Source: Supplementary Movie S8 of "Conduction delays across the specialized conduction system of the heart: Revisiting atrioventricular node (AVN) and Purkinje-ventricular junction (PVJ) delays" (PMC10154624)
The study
The authors optically map action potentials in perfused rabbit hearts stained with the voltage-sensitive dye di-4 ANEPPS. Blebbistatin reduces movement. The right ventricle is cut open so that the camera views its inner surface (endocardium) and Purkinje fibers (PFs).

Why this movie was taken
It is the intact, before-cut recording of a right ventricular apex region with free-running PF branches, one of which was later cut. Single view, 4 mm x 4 mm (about 10 µm per displayed pixel if the whole field is shown). Red brightness probably shows the rate of change of the voltage signal (dF/dt, action potential upstroke), but no caption confirms this. PF and ventricular upstrokes can both appear at one pixel. The camera ran at 2,000 or 5,000 frames/s for this type of mapping; the interval between movie frames is not stated. No clock or scale bar. Rhythm or pacing is not stated.

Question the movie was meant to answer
With the PF branches intact, where and when does electrical activation appear in this field, and what pattern does it follow?

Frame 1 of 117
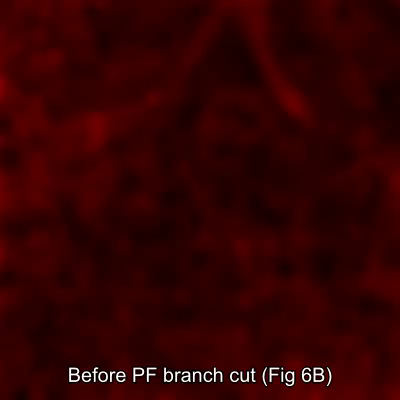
The tissue is the inner surface of the rabbit right ventricle near the apex, where free-running Purkinje fibers cross over working myocardium. Purkinje cells are known from other work to be joined by abundant gap junctions and to have large sodium currents, so an impulse runs along a fiber faster than through muscle. It passes to ventricular myocytes only at scattered Purkinje-muscle junctions, usually after a short delay because a thin strand must charge a large muscle mass. The recording asks which path activation takes while the branches are intact, as the reference for the later cut: fibers first, then muscle, or a wavefront arriving through muscle.

Most of the ventricular muscle shows no organized upstroke yet; its weak, patchy signal is probably noise in dF/dt between or before action potentials. Two strands diverging from a common point at the upper edge stand out faintly, and are probably Purkinje branches of one fiber. The right-hand one is strongest toward its far end, about 1 mm from the fork. That could be an impulse already entering the fibers ahead of the muscle, but uneven dye signal could look the same. One frame cannot separate these or give a direction of travel; a brightening that moves along the strands would favor conduction.

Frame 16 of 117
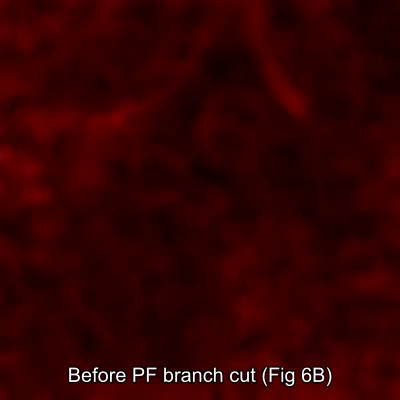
The tissue is still between upstrokes: neither the Purkinje branches nor the ventricular muscle shows an activation that starts somewhere and spreads. The right-hand branch keeps much the same signal along its length, with its far end strongest throughout. This weakens the earlier suggestion that an impulse was already entering the fibers. Purkinje conduction in other work runs at roughly 1 m/s or more, so an impulse would cross this 1 mm segment in about a millisecond and leave it quiet, whereas this signal stays put. More likely, the branches stand out through a stronger baseline, perhaps from heavier dye signal or slight residual movement of a free-running strand.

The left-hand branch, which bends away toward the muscle on that side, brightens in shifting patches with no consistent order, as does the muscle beside it. That fits noise better than conduction or transfer at a Purkinje-muscle junction. The path of activation therefore remains unanswered, but both branches now have a resting baseline for judging a true upstroke.

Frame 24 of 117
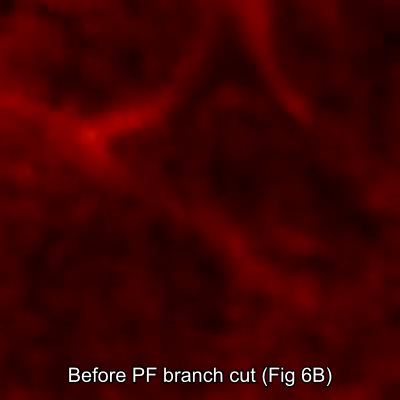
The Purkinje network is now firing ahead of the ventricular muscle: a coherent upstroke rises along connected strands while the muscle between them stays near its noisy baseline. The signal strengthens first along the strand from the left edge and around a junction where three strands meet. It then grows along the limb toward the upper fork and along a long diagonal strand toward the lower right, whose far part brightens last. By now the left-edge strand is fading slightly while the junction peaks, and the right-hand branch is strengthening near the fork.

This order favors an impulse entering from the left and dividing at the junction, probably through gap-junction-coupled Purkinje cells. The overlap of the upstrokes leaves the direction provisional, since a second input from the upper edge could also contribute. The earlier picture of a left branch simply bending toward muscle was incomplete: it belongs to a branching network. No transfer to muscle is evident yet.

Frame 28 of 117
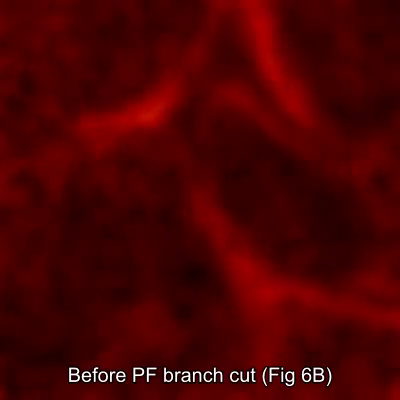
The Purkinje impulse is now moving outward through the network. The strand from the left edge has dropped to baseline and the three-way junction is fading. Meanwhile the strongest upstroke has moved about 0.6 mm along the limb to its bend. This trailing fall, with the peak ahead of it, strengthens the case for entry from the left.

The thin diagonal strand carries the other arm: its signal fades near the junction and strengthens down to a second branch point, then along a strand to the right edge, with a fainter one running downward. From left edge to right edge the upstroke covers about 4.5 mm in roughly five frames, which supports one impulse conducted along connected Purkinje cells. A second structure is also appearing: the signal above the branch point now points up toward the limb's bend instead of back to the junction, so a separate strand or muscle bundle probably meets the diagonal here.

The right-hand branch has brightened from the upper edge downward while the limb near the fork remains weaker, so that branch probably receives its own input from above. A fainter strand alongside it is also rising. The muscle shows only faint, diffuse patches near the lower branches, too weak to call Purkinje-muscle transfer.

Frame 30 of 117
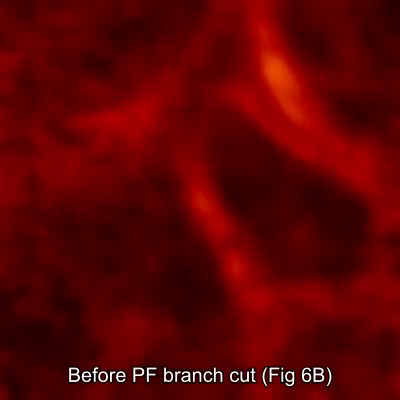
The later arm of the network is now firing: the right-hand branch reaches its steepest upstroke so far, while the limb at the left continues to recover. Its signal extends down and outward from the bright middle stretch to the right edge, and the earlier downward brightening supports its own input from above. The neighbouring strand rises with it and the two merge into a broad band. This width could mean muscle beneath or beside the fibers is joining in, but lateral blur of parallel strands would look similar.

At the diagonal, two structures now separate. The thin Purkinje strand from the left junction is past its peak along its upper stretch, as expected behind an impulse travelling to the right edge. The new strong signal belongs to a thicker bundle running from the lower branch point up toward the limb's bend. It rises most in its middle, within about 0.3 mm of the thin strand. That closeness and delay suit local transfer from Purkinje fiber to muscle, although no junction is resolved.

Muscle enclosed by the strands remains quiet, and the faint rise on the left is too diffuse to call a wavefront.

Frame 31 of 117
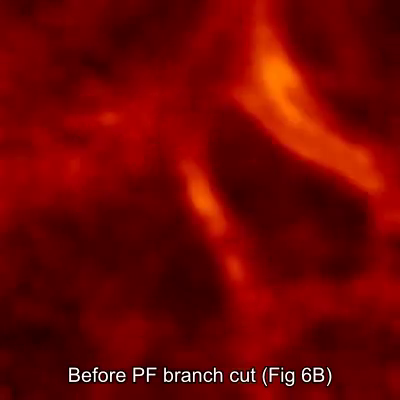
Excitation is now spreading along two thick bundles from places beside the earlier Purkinje strands. The right-hand pathway depolarizes steeply along about 2 mm of its course, from below the upper edge to near the right edge. Its middle leads while the stretch toward the upper edge and the far end follow, so this steep phase does not simply continue the Purkinje entry from above. Muscle excited locally from the right-hand strand fits better. The neighbouring strand has risen strongly too, and its tapered upper end shows it converging on the main branch. This weakens blur as the full explanation for the broad band.

The bundle between the limb's bend and the lower branch point behaves similarly: its middle is steepest and both ends lag, while the branch point itself lags behind its upper part. Spread in both directions from a point near the thin diagonal strand again suggests a Purkinje-muscle junction close by.

The muscle on the left shows slightly more diffuse, patchy signal, but no clear front; the enclosed area remains quiet.

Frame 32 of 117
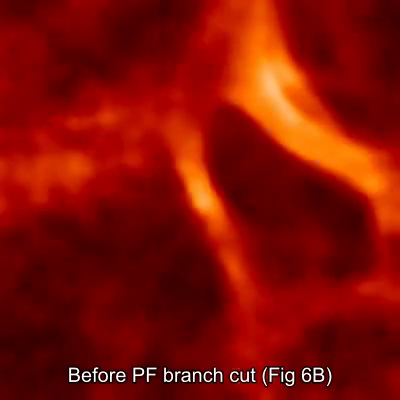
The tissue is moving from Purkinje firing into a second activation phase, with working muscle probably giving most of the signal. The bundle below the limb's bend strengthens along most of its length, and its signal now reaches up toward the bend, which fired only about five frames ago. Purkinje cells that have just fired should be refractory, so re-excitation there is unlikely; a later upstroke from muscle beneath or beside the fiber fits better.

The right-hand pathway steepens together from the upper edge to the right edge, and the wedge between it and its neighbour fills in. That breadth also suggests muscle, though closely packed fibers could blur together. On the left, muscle shows its strongest patch yet, about half a millimetre below the strand that brought the first impulse in. Transfer at a Purkinje-muscle junction is possible, but no front spreads from it yet. The enclosed area remains quiet, so muscle activation is not uniform.

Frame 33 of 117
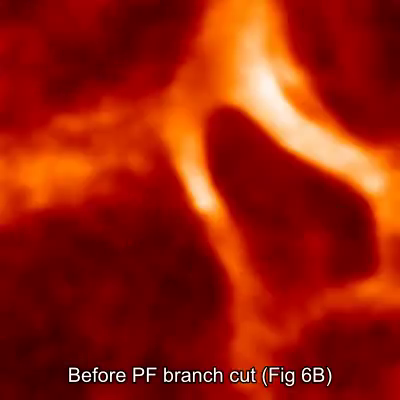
The second activation phase now involves nearly the whole branching structure. The right-hand pathway reaches its strongest upstroke so far and the bundle below the limb's bend steepens, while the bend itself rises again after its earlier firing. A second upstroke so soon after the first supports working muscle activating after its Purkinje fibers, since those cells should still be refractory. On the left, a broad band rises below the thin strand that fired first, while the strand's own track at the left edge stays weak; this band is therefore probably muscle and not the same fiber firing again.

The regions rise together instead of one front crossing the field, which suits several Purkinje-muscle junctions delivering excitation almost at once, though smoothing of dF/dt could hide short delays. The right-hand pathway and the middle of the left bundle lead, while the lower branches trail.

The upstroke stays sharply within thick strands, so these are probably muscular trabeculae. The thin early Purkinje strands run beside or across them and match their courses only in part, as free-running fibers would. The enclosed area I called quiet muscle may instead be a recess or deeper wall.

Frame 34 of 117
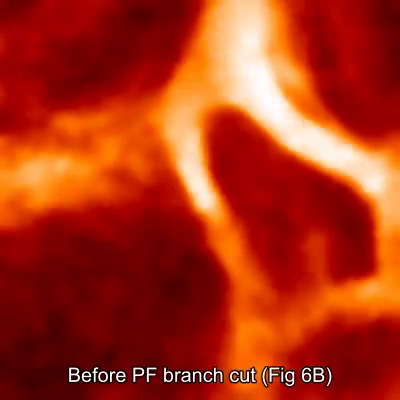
The second activation phase is still building, and the late regions are catching up. The lower branches and the right-edge tissue linking them to the right-hand pathway steepen clearly, while that pathway, already near its maximum, now peaks over a longer stretch toward the upper edge. The tissue between the upper fork and the limb's bend fills in as one broad sheet, and the left band strengthens too. Such a wide, nearly simultaneous rise supports muscle excited from several Purkinje-muscle junctions, though spread through muscle down the right edge could also contribute over this short distance.

Within the enclosed area, a short spur joined to the lower-right strand now rises above its surroundings. It is probably a small muscle bundle or fiber dipping out of focus, so this area is not wholly silent, as I described it. Its general faint rise could be deeper wall starting to activate or light scattered from the bright strands. The muscle at lower left remains without a clear upstroke.

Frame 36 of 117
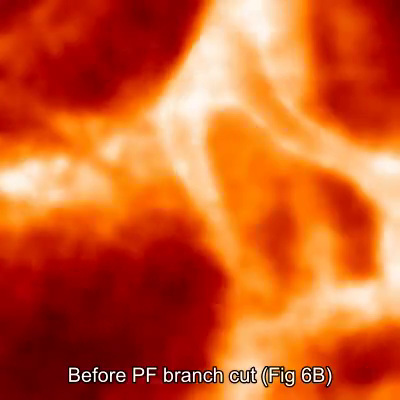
Activation is now reaching the wall muscle between the strands. The enclosed area rises from near baseline at frame 34 to a clear upstroke, even as the adjacent right-hand pathway begins to fade. Scattered light should fade with that pathway, so this is probably a real, later muscle activation, and it corrects my suggestion that the area might be only a recess. Its right-hand pocket lags despite touching the early pathway. The wall is therefore probably not excited evenly across that border, but through limited connections or from deeper muscle.

The right-hand pathway is passing its steepest depolarization along a narrow core while its margins stay strong. The core may be the earliest-activated bundle, flanked by later muscle. Meanwhile, the strongest signal shifts to the right edge, lower branches, limb's bend and left band. Muscle below the left band is also starting to rise, consistent with downward spread, but most of the lower-left muscle remains without an upstroke.

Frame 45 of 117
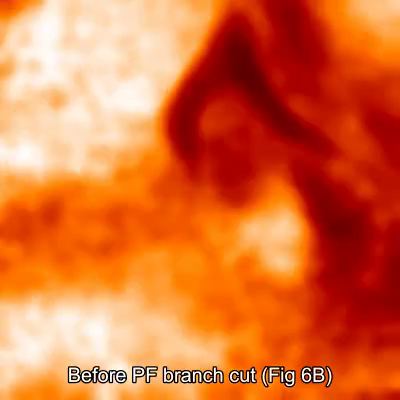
Working muscle is now carrying the activation as a broad wave, while the tissue that fired first finishes its upstroke. In the lower-left muscle, the steepest depolarization moves downward from the left band by about 1.5 mm. Excitation also enters from beside the lower branches, leaving the bottom left corner among the last to rise. This ordered spread, about 0.2 mm per frame and several times slower than the first impulse along the Purkinje strands, strengthens the case for cell-to-cell conduction through muscle. The upper-left muscle also activates late and patchily, and that in the upper right peaks and then fades except near its corner.

The muscle bundles below the upper fork go quiet as a sharp inverted V while muscle around them peaks. They fired early and are probably now in their plateau, when voltage changes little despite continued depolarization. The thin right-hand Purkinje strand runs along the V's outer edge, over muscle that peaked about five frames after the bundles; it is not itself the V. Within the enclosed area, the right-hand pocket peaks and then fades with the right side, so its earlier lag was brief and needs no strong barrier; a lower central patch finishes last.

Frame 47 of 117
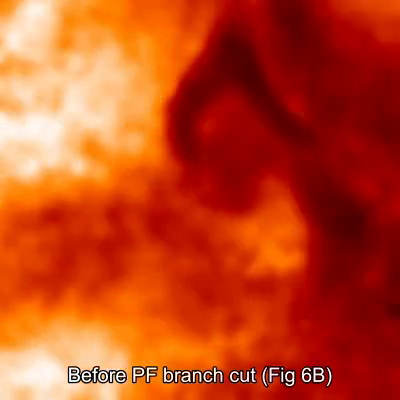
Ventricular activation is now nearly complete on the right, and the last muscle still depolarizing steeply lies toward the left edge. The right-hand muscle, including its late upper corner, drops to weak signal, so the right arm of the inverted V of early bundles now barely differs from its outer neighbours. The left arm still stands out against late upper-left muscle. That supports the V being a difference in timing: muscle on the right has probably now reached its own plateau. Repolarization is unlikely to explain so rapid a loss of the upstroke signal.

The lower-left front withdraws into the bottom corner, continuing its downward and leftward course. The upper-left muscle loses signal first beside the limb and holds it longest near the left edge, which makes the activation I called patchy look more ordered, probably spreading leftward from the limb. The left band between these two regions fades further, consistent with earlier excitation along it that divided the late muscle in two. The enclosed area's lower central patch weakens too, but remains its last active part.

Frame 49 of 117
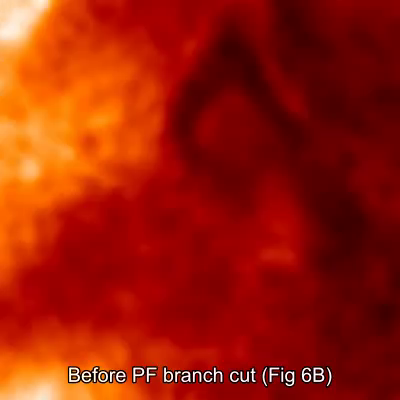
The muscle is finishing its activation at the left margin, where the last upstrokes are draining toward the two left corners. The upper-left muscle goes quiet first along the limb and the upper edge, leaving its corner strongest. This refines the earlier leftward spread to one running up and left. The lower-left front shrinks further into its own corner, as expected if both wavefronts are leaving the field.

The left band falls quiet from the junction outward, while its upper part near the left edge still has signal that merges with the late muscle above. That opposes the first Purkinje impulse, which entered from this edge, and suggests the muscle was excited farther inward and spread back. A longer upstroke at the edge could look similar.

The rest of the upper-left muscle declines gradually, probably because the signal averages cells at several depths activating at slightly different times. The enclosed area's lower central patch is nearly spent.

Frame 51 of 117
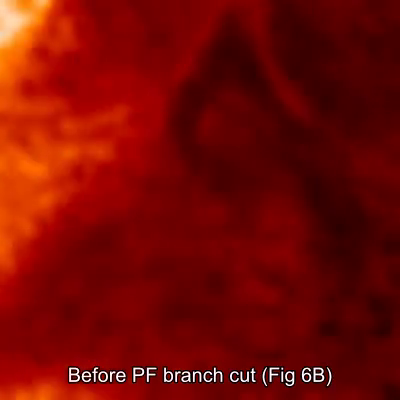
The last muscle upstroke is leaving the field through the left margin, and the lower wavefront exits first. The lower-left muscle, still active in its corner at frame 49, keeps only a weak strip along the bottom edge, while the upper-left corner remains steep. Inland from that corner, the fading edge draws back toward the left by roughly half a millimetre or more, extending the leftward order already seen. It withdraws raggedly, leaving short streaks, perhaps from muscle bundles finishing at slightly different times, although noise could add to them. The left-edge tissue keeps its signal longest higher up, which favors late local activation or spread toward that edge over a simple repeat of the first Purkinje path.

The enclosed area's last patch is spent. Beside the quiet right-hand bundle, a thin strand about 1 mm long persists, strongest at its far end. It resembles the baseline contrast of frames 1 and 16, so it probably marks returning baseline signal in a Purkinje strand and not a new impulse.

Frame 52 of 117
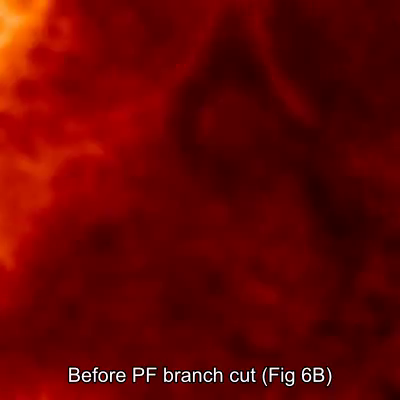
The last muscle upstroke is ending along the left margin, partly by leaving the field and partly by fading where it is. The upper-left corner still depolarizes most steeply but is weakening, and the bottom strip is nearly spent. Between the corner and the middle of the left edge, muscle has dropped enough to split the late signal in two. This gap reaches the edge itself, so the single leftward withdrawal I described at frame 51 was too simple. Tissue along this margin probably finishes at different times, as bundles or depths with separate activation would.

One of the inward streaks fades into its surroundings, while the lower one remains as a weaker, curved tongue about half a millimetre long. Its persistence makes a late bundle somewhat more likely than noise, but its changing outline leaves this uncertain. On the right, the thin Purkinje strand stays in place without a travelling peak, again favoring baseline contrast over a new impulse.

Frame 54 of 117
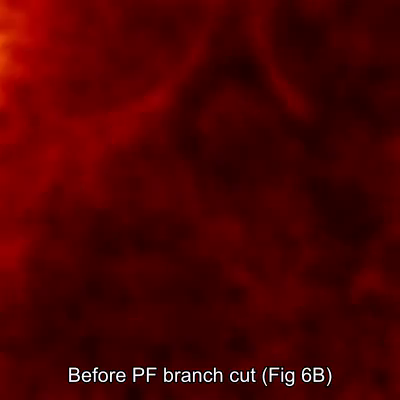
Ventricular activation is almost over in this field: muscle along the left margin has dropped sharply, as expected once cells pass from upstroke into plateau. In the upper left, the remaining steep depolarization shrinks to a sliver at the edge, just below the corner. The corner itself fades, so this last muscle probably finishes toward the left edge, not up through the corner as I suggested at frame 49. A small patch lower on this edge also persists weakly, supporting uneven finishing along the margin, while the bottom strip is spent. The tongue has merged into its surroundings, so a separate late bundle is unproven.

As the muscle quiets, the left limb stands out again as a thin strand curving from the upper edge toward the left, mirroring the one on the right. The right-hand strand keeps nearly steady signal, while the left limb is still fading with the late muscle beside it. Neither carries a travelling peak, so the strands probably show a return of the baseline contrast seen before firing, mixed on the left with fading muscle, and not a new Purkinje impulse.

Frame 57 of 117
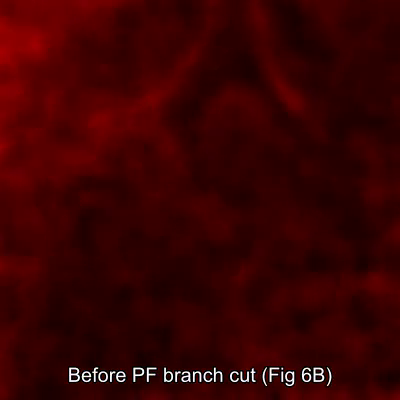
The last muscle in view has now finished its steep upstroke, so the ventricle here has probably entered the plateau, where sodium channels are largely inactivated and voltage changes too slowly to give much dF/dt. The sliver below the upper-left corner fades at the edge, mostly within the first frame or two, and leaves only weak patches that decline more slowly. That tail could be deeper or late-activating cells, or smoothing of the signal. The left band also breaks into faint patches with no consistent order.

The right-hand Purkinje strand keeps its shape and strength, much as it looked before firing. Similar contrast in resting and probable plateau states suggests a baseline difference, such as dye signal or slight movement, and not an upstroke. The left limb dims further and becomes patchy toward its lower end, as the muscle contribution there runs out. No new impulse travels along either strand.

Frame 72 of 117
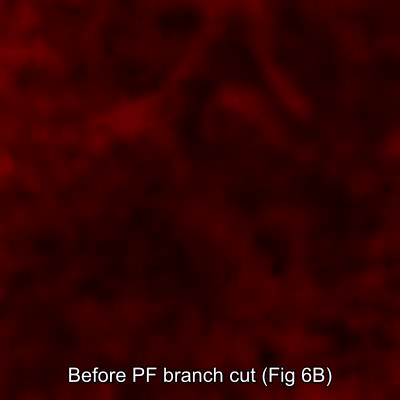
The ventricle stays electrically quiet after its upstroke, with no new impulse in either the Purkinje network or the muscle. The weak tail in the upper-left muscle is gone within about five frames, and what remains is patchy flicker with no spreading order. The muscle is probably in plateau and refractory, so a re-entering impulse would be unlikely. This display may not show repolarization, which is slower and changes voltage in the opposite direction.

The Purkinje branches persist as faint strands. The right-hand one holds its shape, while the left limb remains visible down to the junction, where its signal widens and shifts without travelling outward. Its persistence after the surrounding muscle fades suggests that a real baseline contrast accompanies the fading muscle noted at frame 57. Beneath the fork, a small arch at the top of the enclosed area becomes somewhat clearer but stays put. It is probably the edge of a muscle bundle or fiber seen through dye contrast or slight residual movement, not late activation.

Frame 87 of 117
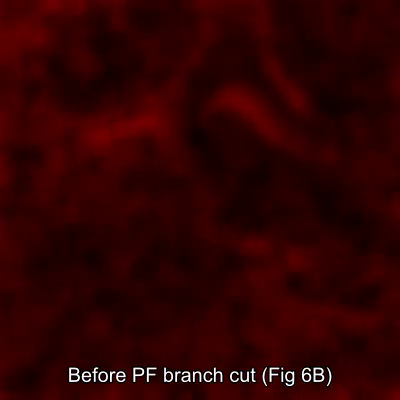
The ventricle still shows no new action potential, but a slow process is gradually strengthening the signal along the arch beneath the fork. The arch grows over about 15 frames into a curved strand roughly 1 mm long beside the right-hand Purkinje branch. The Purkinje and muscle upstrokes crossed structures within a few frames, so this is too slow and too fixed in place for conduction.

Fixed dye contrast alone, which I offered at frame 72, would not grow. The strengthening edge beside a dark rim suggests slight movement of a raised bundle or fiber. Excitation is known to trigger contraction after a delay, and blebbistatin may leave a little, though slow voltage change or baseline drift remains possible.

Near the left junction, the signal breaks up, then settles by frames 85 and 87 into a short streak. It does not pass into the limb or muscle, so residual movement or noise fits better than a Purkinje impulse.

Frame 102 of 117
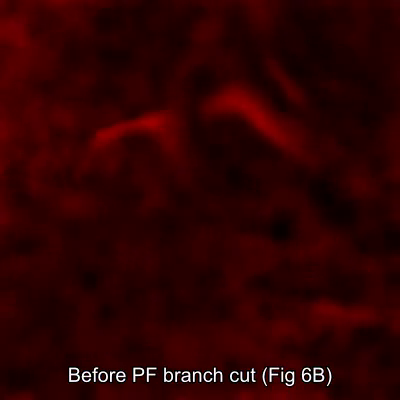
The ventricle still shows no new impulse, but it is probably beginning to move slightly as contraction follows excitation. The arch beneath the fork keeps strengthening, and the streak at the left junction sharpens from about frame 92 into a band roughly 0.7 mm long. That persistence rules out the noise I allowed at frame 87. From about frame 95, a third streak strengthens near the lower branches at the right edge. None passes its signal to connected strands or muscle.

Movement explains this pattern best: all three lie along edges running mainly across the field, while the more upright limb fades. A small shared upward or downward shift would change fluorescence most where it crosses such edges. Repolarization should instead involve broad muscle, although slow drift remains possible.

The right-hand Purkinje strand loses its upper stretch and shortens, so its contrast is not as fixed as I described; movement or drift probably contributes there too.

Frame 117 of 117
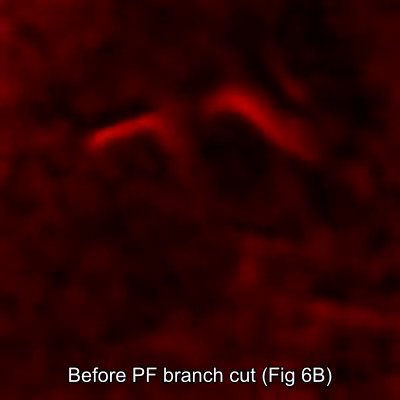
The ventricle ends the recording with no second impulse, while a slow, fixed change, probably slight contraction, continues. The arch beneath the fork and the left junction's streak stay in place and strengthen modestly; the arch lengthens toward the lower right, while the right-hand Purkinje strand fades further. Strengthening on one side of a strand beside fading on the other is what a small sideways shift of a raised bundle or fiber would give. If each movie frame is one camera frame, at either stated rate, the arch's growth began only milliseconds to a few tens of milliseconds after the muscle upstroke. That suits excitation-contraction delay better than rabbit ventricular repolarization, which takes longer.

The junction's streak also bends down onto the upper end of the bundle below the limb's bend, so my single upward or downward shift was too simple; the bundles may also twist or bend. Faint patches near the lower branches flicker without spreading.

With branches intact, this movie therefore shows one sequence: upstrokes in thin connected Purkinje strands, a near-synchronous second phase in the muscle bundles they accompany or cross, then muscle activating between the bundles and finishing at the left margin. Entry from the left and upper edges is well supported, but Purkinje-muscle junctions remain inferred.

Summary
In this part of the right ventricle, Purkinje strands fire first, followed by muscle. Through frame 16, the tissue showed no spreading upstroke. From about frame 21, an upstroke entered along a thin strand at the left edge and divided at a junction. One arm reached the limb's bend by about frame 27; the other followed a thin diagonal strand to the right edge by about frame 28, roughly 4.5 mm in five frames. A right-hand branch rose separately, from the upper edge downward (frames 23–27). A much stronger second phase then began within thick bundles beside or crossing these strands (frames 30–34), starting mid-bundle and spreading both ways; this is probably muscle excited through several Purkinje-muscle junctions. The enclosed wall followed by frame 36. By frame 45, activation was spreading downward through the lower-left muscle at about 0.2 mm per frame, while the early bundles had gone quiet. The right side had nearly finished by frame 47 and the left margin by frame 57. No second impulse followed through frame 117; slow, stationary changes on a few edges probably reflect slight contraction. If movie frames are consecutive camera frames, frames 21–57 span about 7 or 18 ms (at 5,000 or 2,000 frames/s).

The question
The movie largely answers this. Activation appears first in thin connected strands (frames 21–28), then almost together in the muscle bundles (30–35), then in the muscle between and around them (from 36), ending at the left margin (51–57). The pattern is a branching network followed by near-synchronous tissue activation, not one front crossing the field. Two inputs are supported: one from the left edge, running rightward along the diagonal, and one from the upper edge. In the after-cut recording of what is probably the same region, the upper right-hand branch still fires first, but no early strand appears on the left, where muscle now activates last. No Purkinje-muscle junction is directly resolved. The frame interval is not stated; 2,000 frames/s would give about 1.8 m/s along the Purkinje path and 0.4–0.5 m/s through muscle, more plausible than the values at 5,000 (about 4.4 and 1.1 m/s), but this is an inference. The display's meaning as dF/dt is also unconfirmed.

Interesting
1. Purkinje and later upstrokes are separated by about 8–13 frames: near frame 27 and then 36 at the limb's bend, for example. This is 4–6.5 ms at 2,000 frames/s, close to the 5–8 ms anterograde junction delay used for rabbit models (PMC12089142), and 1.6–2.6 ms at 5,000. It probably reflects transfer to muscle, but travel from a junction elsewhere would add to it. I am moderately sure. Single-pixel traces, microelectrode recordings from both cell types and histology would test it.

2. The enclosed wall lagged behind the early right-hand pathway beside it, and its lower central patch finished late (frames 36–49). Coupling to that pathway may be limited, or excitation may arrive from deeper muscle. My confidence is low to moderate. Cutting nearby strands, mapping with depth resolution and staining connexins could separate these.

3. The arch and the left junction's streak strengthened slowly in place (frames 72–117), with fading on the adjacent side, beginning, on the same timing assumption, within tens of milliseconds of the muscle upstroke. Residual contraction despite blebbistatin is likely, and similar late edge changes follow activation after the cut, but slow voltage change or drift remains possible. Ratiometric imaging, motion tracking or more blebbistatin would test this.

